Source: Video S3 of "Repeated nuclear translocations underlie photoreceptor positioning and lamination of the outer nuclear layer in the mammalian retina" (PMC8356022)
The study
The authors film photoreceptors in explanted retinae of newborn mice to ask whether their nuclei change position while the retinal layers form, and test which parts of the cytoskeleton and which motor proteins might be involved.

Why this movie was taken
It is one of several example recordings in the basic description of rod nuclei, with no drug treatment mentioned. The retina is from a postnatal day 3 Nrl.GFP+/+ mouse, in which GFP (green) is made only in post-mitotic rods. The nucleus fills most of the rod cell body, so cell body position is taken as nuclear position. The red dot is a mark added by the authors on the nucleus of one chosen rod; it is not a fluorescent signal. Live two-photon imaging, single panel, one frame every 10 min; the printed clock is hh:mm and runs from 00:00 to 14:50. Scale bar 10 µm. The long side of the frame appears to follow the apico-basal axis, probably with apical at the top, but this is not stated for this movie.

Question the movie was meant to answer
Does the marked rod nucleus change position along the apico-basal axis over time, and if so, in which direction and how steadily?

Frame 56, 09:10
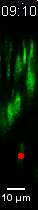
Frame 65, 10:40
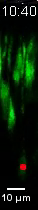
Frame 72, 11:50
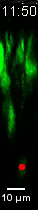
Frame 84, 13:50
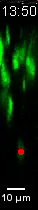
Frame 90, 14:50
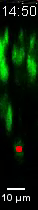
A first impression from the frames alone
A compact GFP swelling moves apically along the strand while the marked nucleus also returns apically. Seen: a small elongated swelling moves about 12 µm apically from about 12:10 to 13:50. Over the same period the marked nucleus rises about 8 µm. The swelling ends up slightly farther ahead of the nucleus, and it disappears by 14:00. Known: in some migrating neurons, a cytoplasmic swelling holding the centrosome or Golgi advances ahead of the nucleus before the nucleus is pulled after it. Inference: a similar two-step arrangement, or cytoplasm flowing along a shortening process, may accompany apical return in rods. The distance to the nucleus is much longer than in those neurons, and the swelling could belong to another cell.

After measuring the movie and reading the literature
A drifting green bead, not a nuclear guide
In one film, a small green bead above one marked young rod cell slides about 11 micrometres toward the top of the retina over 100 minutes, but the nucleus starts rising about 20 minutes earlier and the bead may belong to a neighbouring rod, so it is not evidence of a structure that leads the nucleus.

Newborn rods hang from the top of the retina by a thin process while their nuclei drift down and sometimes return. The first reader saw a small bright swelling, far above the marked rod, moving up as the nucleus rose, and suggested a two-step arrangement like that of migrating cortical neurons.

The tests that would settle this, membrane labelling to show which cell owns the swelling and timing over many returns, cannot be made with these films. The one timing test available goes against a leading swelling in 1 of 1 event here.

The bead is real: tracked in 11 of 11 frames from 12:10 to 13:50, it moves 11.5 µm apically and brightens three- to four-fold before vanishing in one frame. The apical margin and right soma do not follow that path. A similar spot was already present from about 10:50. The last step, at 13:50, is shared by bead, nucleus and a neighbouring soma and may be local tissue motion.

The nucleus rises first, 12:10-12:50; the bead moves mainly 12:30-13:10, while the nucleus partly slips back. Against a claim of independence, positions correlate at 0.86-0.87 and steps at 0.47-0.55 when the bead is placed two to three frames later. So a bead following the nucleus is possible; a bead leading it is not what is seen. In the one other return that could be tested, in the segmented rod of Video S5, the bead was still, then moved basally before the nuclear jump, with a weak, possibly reversed position during it.

A centrosome-bearing swelling is also unlikely: in 3 of 3 centrosome series in Fig. S2 the centrosome stays at the apical limit. The known swelling lies close to the nucleus (PMC5532600), not 30-38 µm away.

Ownership is open. A faint, interrupted ridge links the bead to the marked soma, and S5 shows one deep rod with a bright tongue, beads and a nearly invisible stretch. Yet the bead sits at the tip of a haze widening toward an upper neighbour and drifts that way, as a withdrawn basal process might. A slanted process crossing the image plane is also possible.

The paper's montage of this cell (Fig. S1C) stops at 10:00, and no bead is described in what I read. Varicosities and retracting processes are ordinary in young neurons (established knowledge). I regard this as a single, ambiguous bead; what it contains and why it moves are untested.

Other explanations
1) Centrosome/Golgi swelling leading the nucleus: about 3%. For: same direction. Against: in the three Centrin2-DsRed series of Fig. S2B-D (3 of 3) the centrosome stays at the apical limit during rapid returns; nucleus moves first; distance 30-38 µm whereas the known swelling is proximal. Golgi not imaged; this return is slower than the paper's 'rapid apical' class.
2) Cytoplasm displaced by the rising nucleus: about 12%. For: bead lags 2-3 frames, delayed step correlation 0.47-0.55, brightening 3-4 fold. Against: nucleus slips back during much of the bead's rise; lag chosen after looking, one event.
3) Slanted process crossing the displayed plane: about 12%. For: 10 min interval, lateral drift, one-frame disappearance. Against: 11 smooth positions.
4) Drift, local tissue shift or splice for the whole path: about 3%. Against: right soma and apical margin do not follow; f84-85 frame correlation 0.883 is within the range of other pairs (0.874-0.957). Local shift may explain the f84 step alone.

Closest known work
Nearest opened: PMC5532600 (review, passages read): a cytoplasmic dilation/swelling at the proximal leading process contains centrosome and Golgi, and forms before nuclear movement. Same: a bulge in a process on the side toward which the nucleus moves. Different: here 30-38 µm away, nucleus first, centrosome elsewhere in this cell type. PMC8356022 (source, opened): same cells, nuclear returns, apical centrosome; no bead. Listing only, not opened: PMC4289176, PMC3465324, PMC2791877, PMC7538155. Six title/abstract searches showed nothing on moving varicosities in rod processes. What is left as new: one unreported moving bead beside one rod, of uncertain ownership.

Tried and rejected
Whole-path drift and splice. A soma-edge estimate of nuclear position was contaminated by the left spindle and discarded in favour of the authors' dot; its correlations are not used. 'Ridge minus right flank' also picks up left-spindle bleed and is not used as proof. Red-dot detection failed in S5 (only f1 returned, wrongly), so nuclear position there was read by eye, and the S5 green is the authors' segmentation, which can fragment a dim process into apparent beads. S2 kymograph: bead not resolvable.

